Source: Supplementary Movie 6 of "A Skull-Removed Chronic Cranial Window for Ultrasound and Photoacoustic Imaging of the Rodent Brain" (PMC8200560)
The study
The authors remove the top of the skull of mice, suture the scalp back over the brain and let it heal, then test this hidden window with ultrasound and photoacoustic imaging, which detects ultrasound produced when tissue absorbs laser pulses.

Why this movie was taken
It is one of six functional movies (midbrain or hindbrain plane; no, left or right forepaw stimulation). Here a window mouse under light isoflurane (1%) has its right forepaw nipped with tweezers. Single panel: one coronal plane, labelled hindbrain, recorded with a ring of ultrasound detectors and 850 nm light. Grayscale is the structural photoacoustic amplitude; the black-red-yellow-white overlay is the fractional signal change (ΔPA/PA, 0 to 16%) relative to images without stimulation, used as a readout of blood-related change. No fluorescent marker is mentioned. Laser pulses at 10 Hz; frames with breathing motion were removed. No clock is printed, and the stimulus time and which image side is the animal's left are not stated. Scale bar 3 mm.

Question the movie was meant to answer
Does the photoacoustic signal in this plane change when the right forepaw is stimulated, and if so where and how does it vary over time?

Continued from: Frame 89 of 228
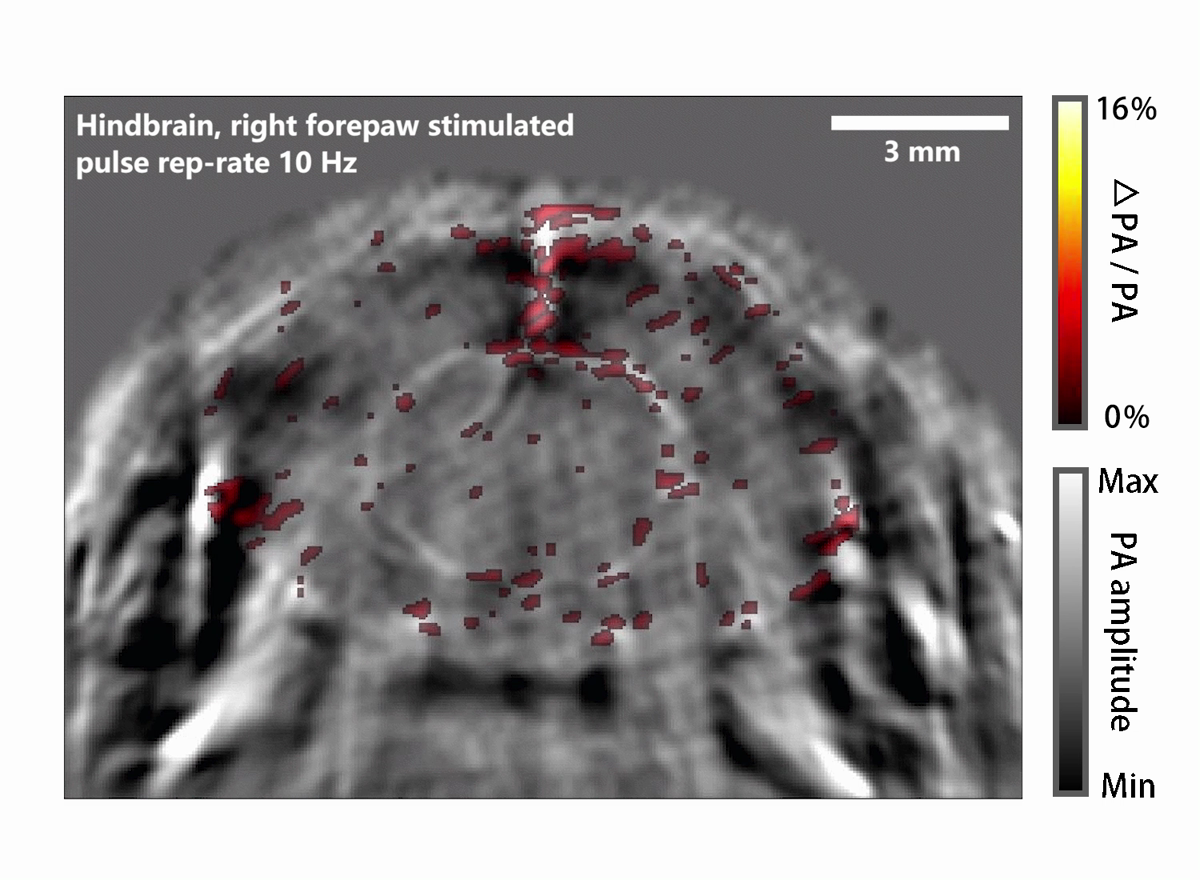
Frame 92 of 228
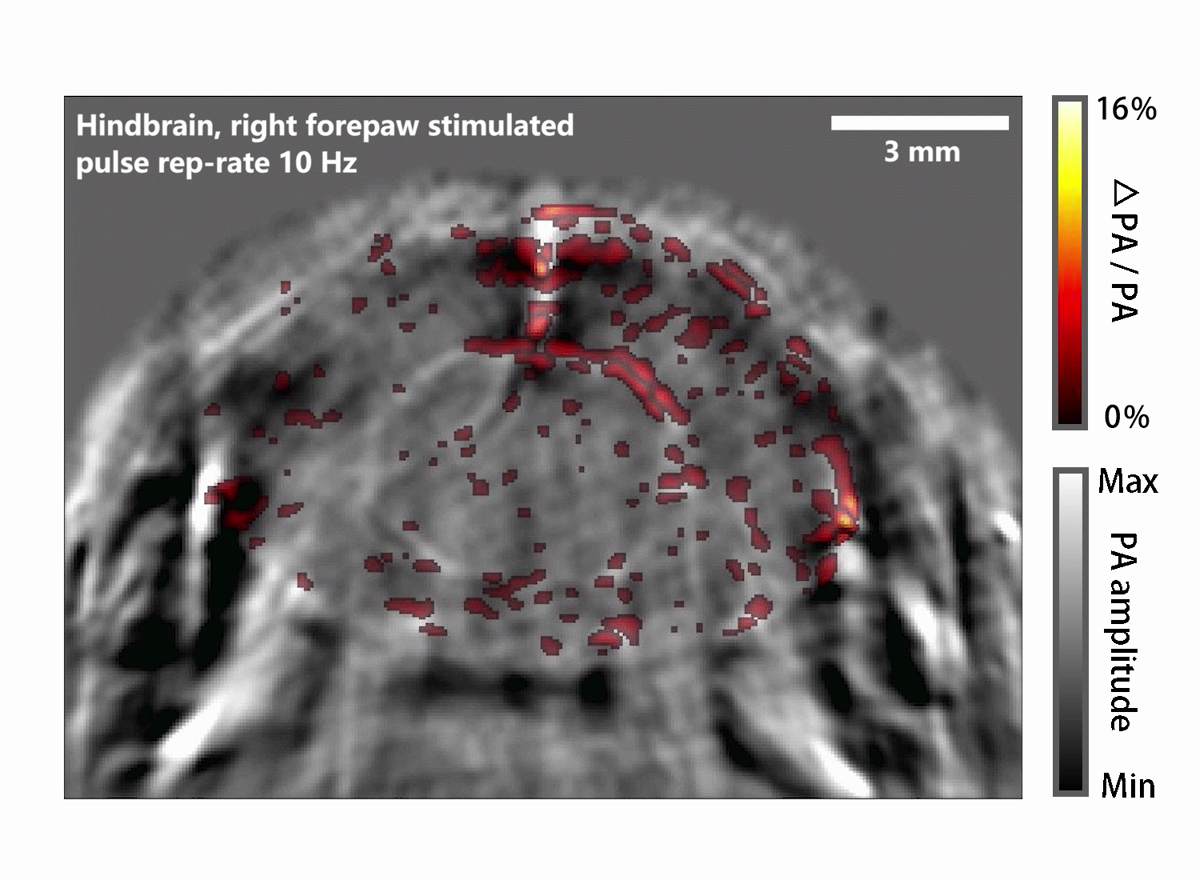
The vessels of the favoured half strengthen the third rise, while the opposite lateral vessel weakens slightly. The curved outline, patchy at frame 89, becomes almost continuously covered near the midline and reaches about 7%; the favoured lateral vessel reaches about 12%, among the largest changes in the plane. More spots appear at the base and in the deep core, but these stay small and scattered, so no brain nucleus or cerebellar region stands out as responding to the nip.

A shared pressure surge alone should not lower one side while raising the other; a slight head tilt could, as could unequal vessel filling. However, signal now covers the curved outline itself, tissue on both sides of the midline vein rises, and opposite vessel flanks gain almost equally across the plane. A simple sideways shift explains that poorly.

This is the very next image after frame 89, so the strengthening takes about a tenth of a second unless breathing frames were removed between. That is faster than local dilation normally builds, although a jump across a gap remains possible.

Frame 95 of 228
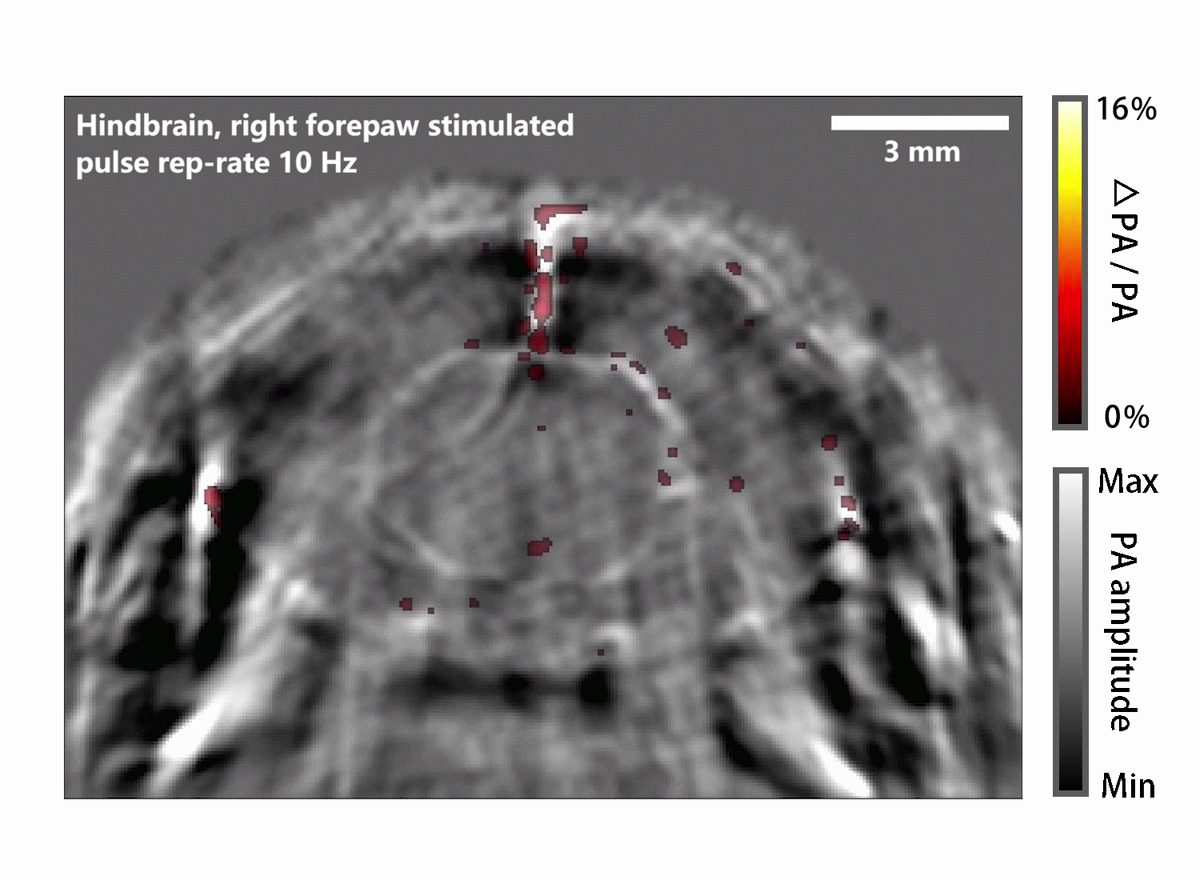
The head's vessels lose the third broad rise in a single image step, so the brain still holds no sustained, localised response to the nip. The curved outline and the favoured lateral vessel, which had been among the strongest sites, keep only small low-level spots, and the basal and brain-tissue patches almost vanish. Because breathing frames were removed, the step may hide a longer gap. The stronger argument against local neurovascular coupling is that widely separated vessels fall together for the third time, which points to a shared driver such as pressure, heartbeat, breathing or head movement.

The midline vein again keeps a low rise within its lumen, now including a stretch that showed none at frame 92. The opposite lateral vessel likewise carries signal on itself rather than beside it. A single shared signal fading below threshold, as I proposed at frame 67, cannot explain gains during a general fall; a separate small change in venous blood, or a slight change in head position, could.

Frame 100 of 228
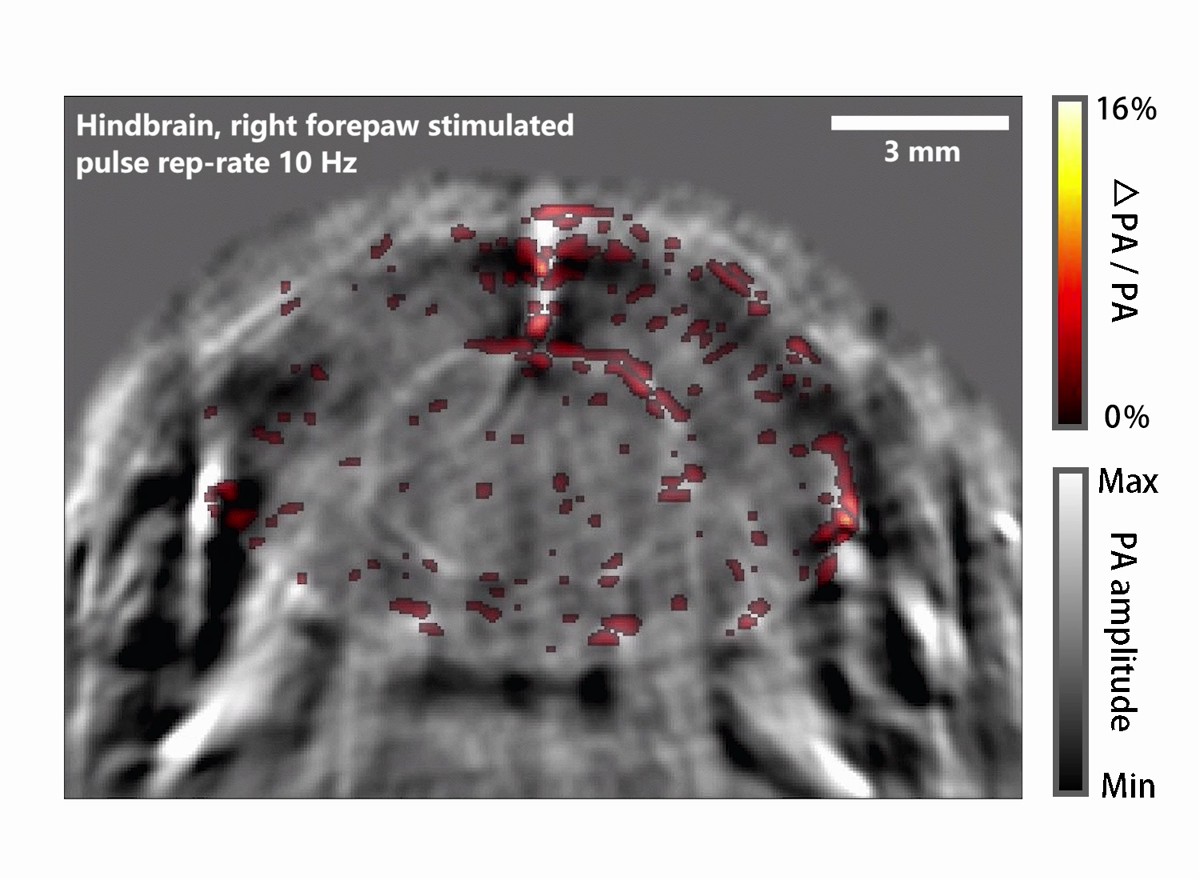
The head's vessels go almost silent, then share a fourth broad ΔPA/PA rise in one image step, so the nip still yields a recurring, head-wide fluctuation instead of one sustained brain response. By frame 98 both lateral vessels and the base are nearly quiet, leaving mainly the midline vein's lumen. At frame 100 the midline, scalp margin, curved outline, favoured lateral vessel and base rise together, with only scattered spots in the deep core.

The favoured lateral vessel gains signal mostly along its outer edge, while its opposite partner gains it on the inner side. This looks like a small sideways shift, but the overlay is cut off across both vessels, and over the whole plane the two flanks of vessels gain almost equally. A shared change in filling or signal strength therefore explains the rise better, with movement at most a minor part.

Part of the midline lumen that carried signal in the lull loses it during this rise, as at frame 92. That alternation weakens my idea of a separate, slower venous change. It could reflect venous filling changing with pressure, or a slight tilt that a plane-wide shift does not capture.

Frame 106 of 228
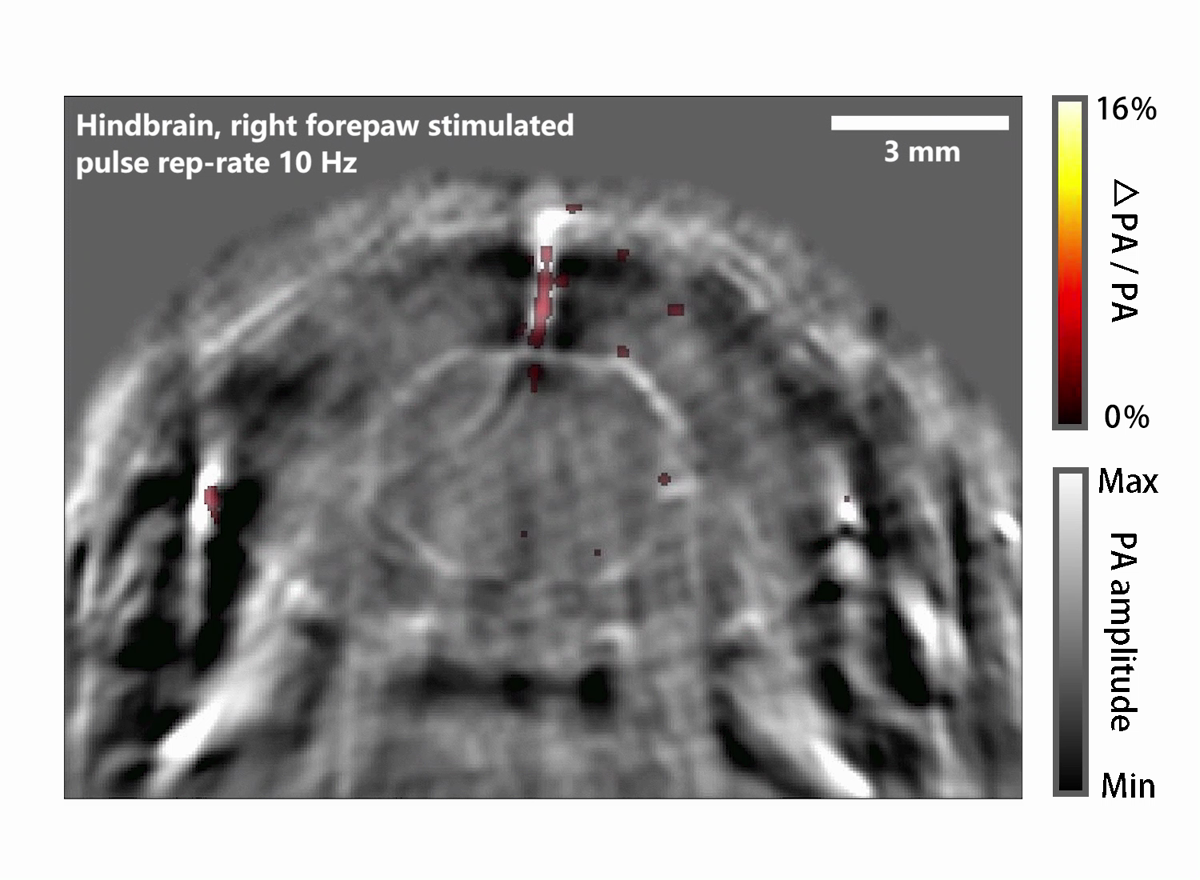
The head's vessels hold the fourth rise almost steady, then lose it in one image step, so the nip has still produced no lasting, localised blood response in the brain. The rise thins slightly by frame 103, mainly as weak tissue spots drop out, while the midline, curved outline and favoured lateral vessel stay raised through frame 105. By frame 106 the outline, scalp margin, base and that lateral vessel are nearly quiet together.

As the rise collapses, the midline vein gains signal in a stretch of lumen that lacked it, and the opposite lateral vessel's signal moves from its inner side back onto the vessel. Blood draining generally from dilated vessels would not explain these gains. The head and its vessels seem to alternate between two repeatable states, which could be two levels of venous filling, a slight tilt or movement through the plane, or both. A simple sideways shift is unlikely to make the rises, because opposite vessel flanks gain together in them. The overlay shows only increases, so matching decreases cannot be checked.

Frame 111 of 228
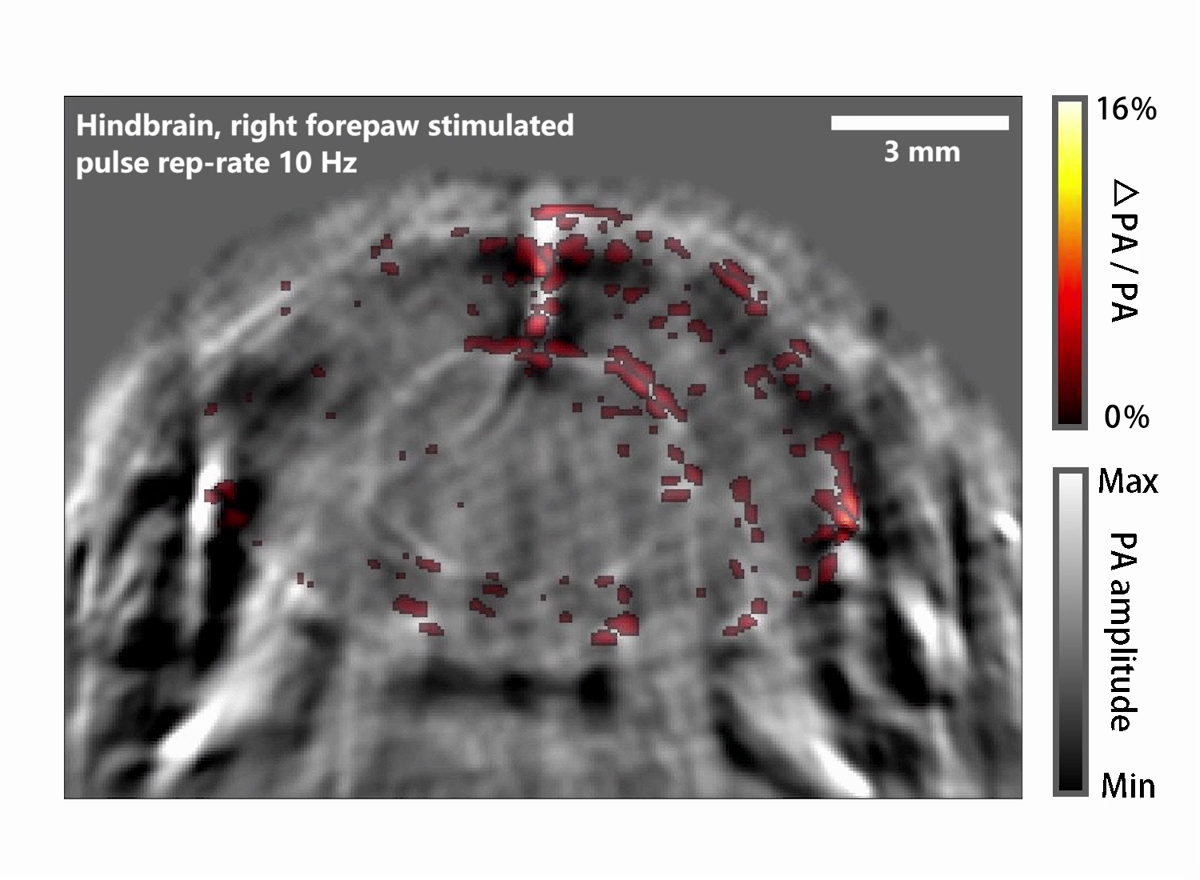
The head's vessels share a fifth broad rise in ΔPA/PA, so the nip still leaves no sustained response confined to one brain region. By frame 109 the midline lumen's signal has become patchier, while low spots appear in the scalp margin above it and on the curved outline. By frame 111 the rise spans those sites, the base and the favoured lateral vessel, where it is strongest at about 9%; the deep core stays sparse.

The last three rises begin near frames 89, 100 and 111, four images apart each time, or about 0.4 seconds if no frames are missing. That is shorter than a usual breath under light isoflurane, so a heartbeat sampled too slowly at 10 Hz is at least as plausible a rhythmic driver. Three evenly spaced rises are weak evidence, and removed frames prevent proper timing.

The favoured lateral vessel gains signal on itself and its inner side, and its partner also gains on the inner side. Gains toward the midline on both sides do not fit a simple sideways shift. Unequal filling, tilt or movement through the plane could contribute.

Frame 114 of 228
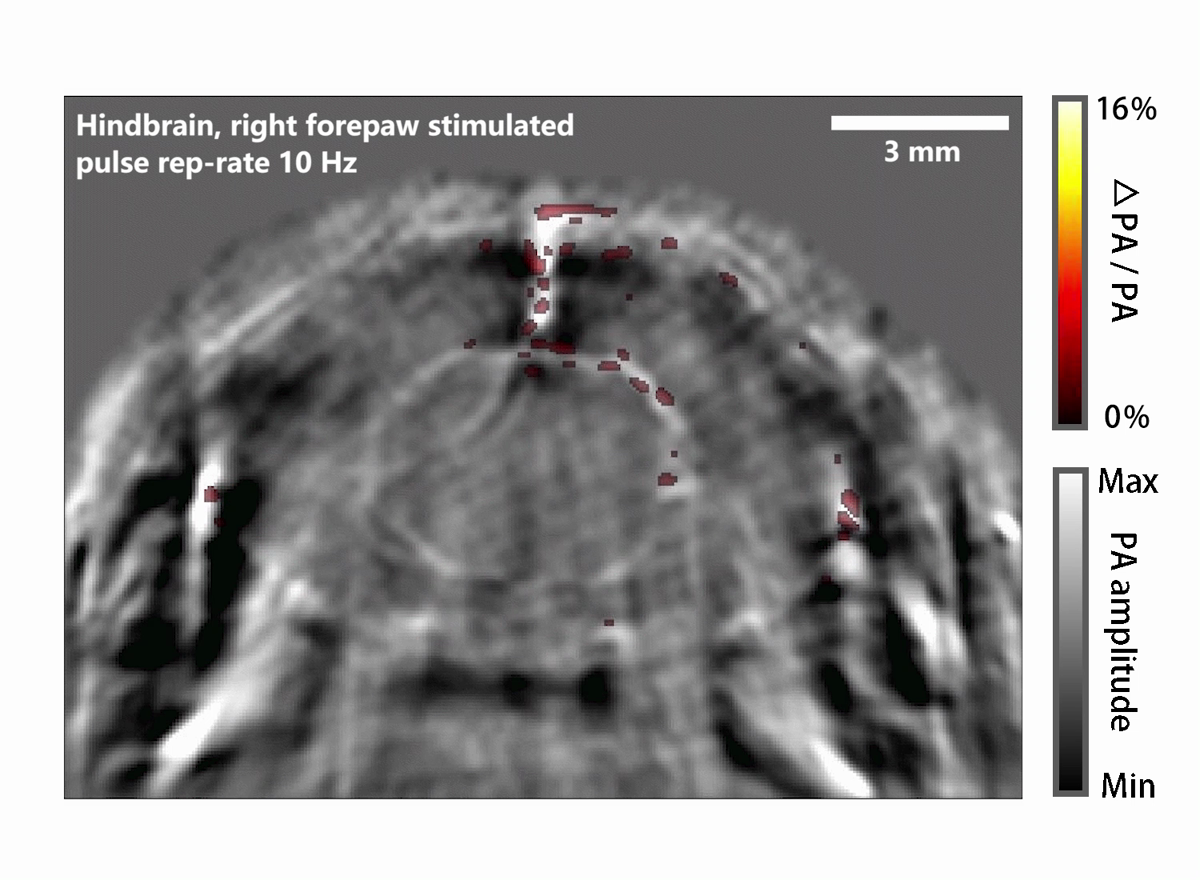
The head's vessels lose most of the fifth rise in a single image step, so the nip still has no sustained, localised effect on brain blood. The base and the tissue between the curved outline and the flank fall nearly silent. The favoured lateral vessel drops from its strong peak to a low remnant, and the outline keeps only isolated spots. The midline vein and the scalp margin just above it retain most of what is left.

This fall differs from those at frames 95 and 106: the midline lumen weakens along with everything else, and the opposite lateral vessel shrinks to a tiny spot rather than gaining signal. A single shared signal fading, with the strongly absorbing midline vein staying above threshold longest, is enough to explain it. The vessels therefore need not always drop into the same low state. A pressure-, pulse- or breathing-linked change in blood filling remains plausible alongside movement.

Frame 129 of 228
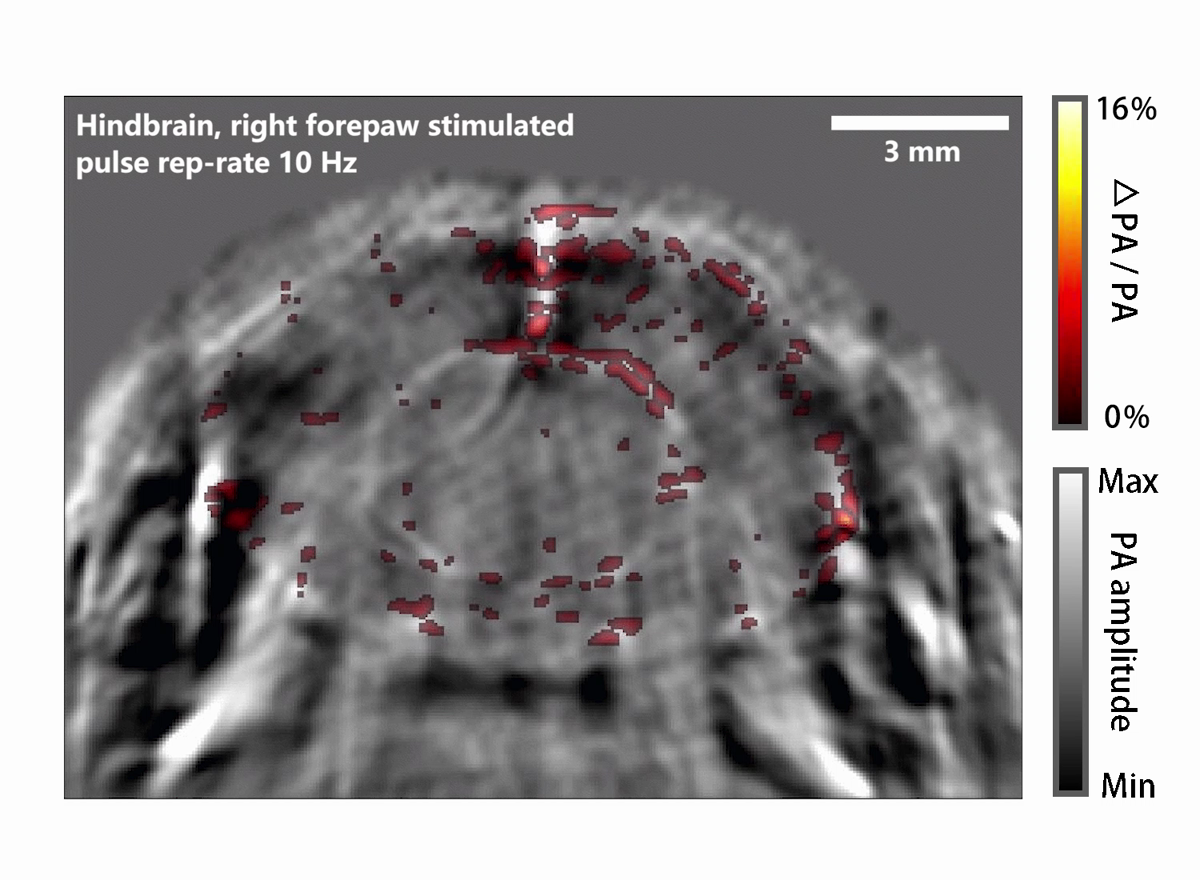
The head's vessels finish the fifth fall, stay weak, then share a sixth broad rise, so the brain still shows no sustained, localised response to the nip. By frame 117 the favoured lateral vessel is silent and the curved outline nearly so, yet the midline lumen and the opposite lateral vessel gain signal. A low, patchy return follows through frame 127, then within one image the midline, outline, scalp margin, base and both flanks rise together, with the deep core again sparse.

The gains at frame 117 undercut my frame 114 view that one fading signal was enough. In the lull the opposite vessel carries its signal largely on itself; in the rise the signal lies on its inner side, as at frames 100 and 106. Venous filling that differs between states could do this, as could a small tilt; opposite vessel flanks again gain equally in the rise, so a simple shift could not produce it alone. The longer gap also breaks the even spacing of frames 89-111.

A patch in dorsal brain tissue, between the outline and the scalp in the favoured half, strengthens at frames 125-127 while most vessels are weak, then fades at 129. The same site also rose at 62, 70, 92 and 111, so it is a small recurring change. It might be a local vessel or a weak tissue response, but it does not last.

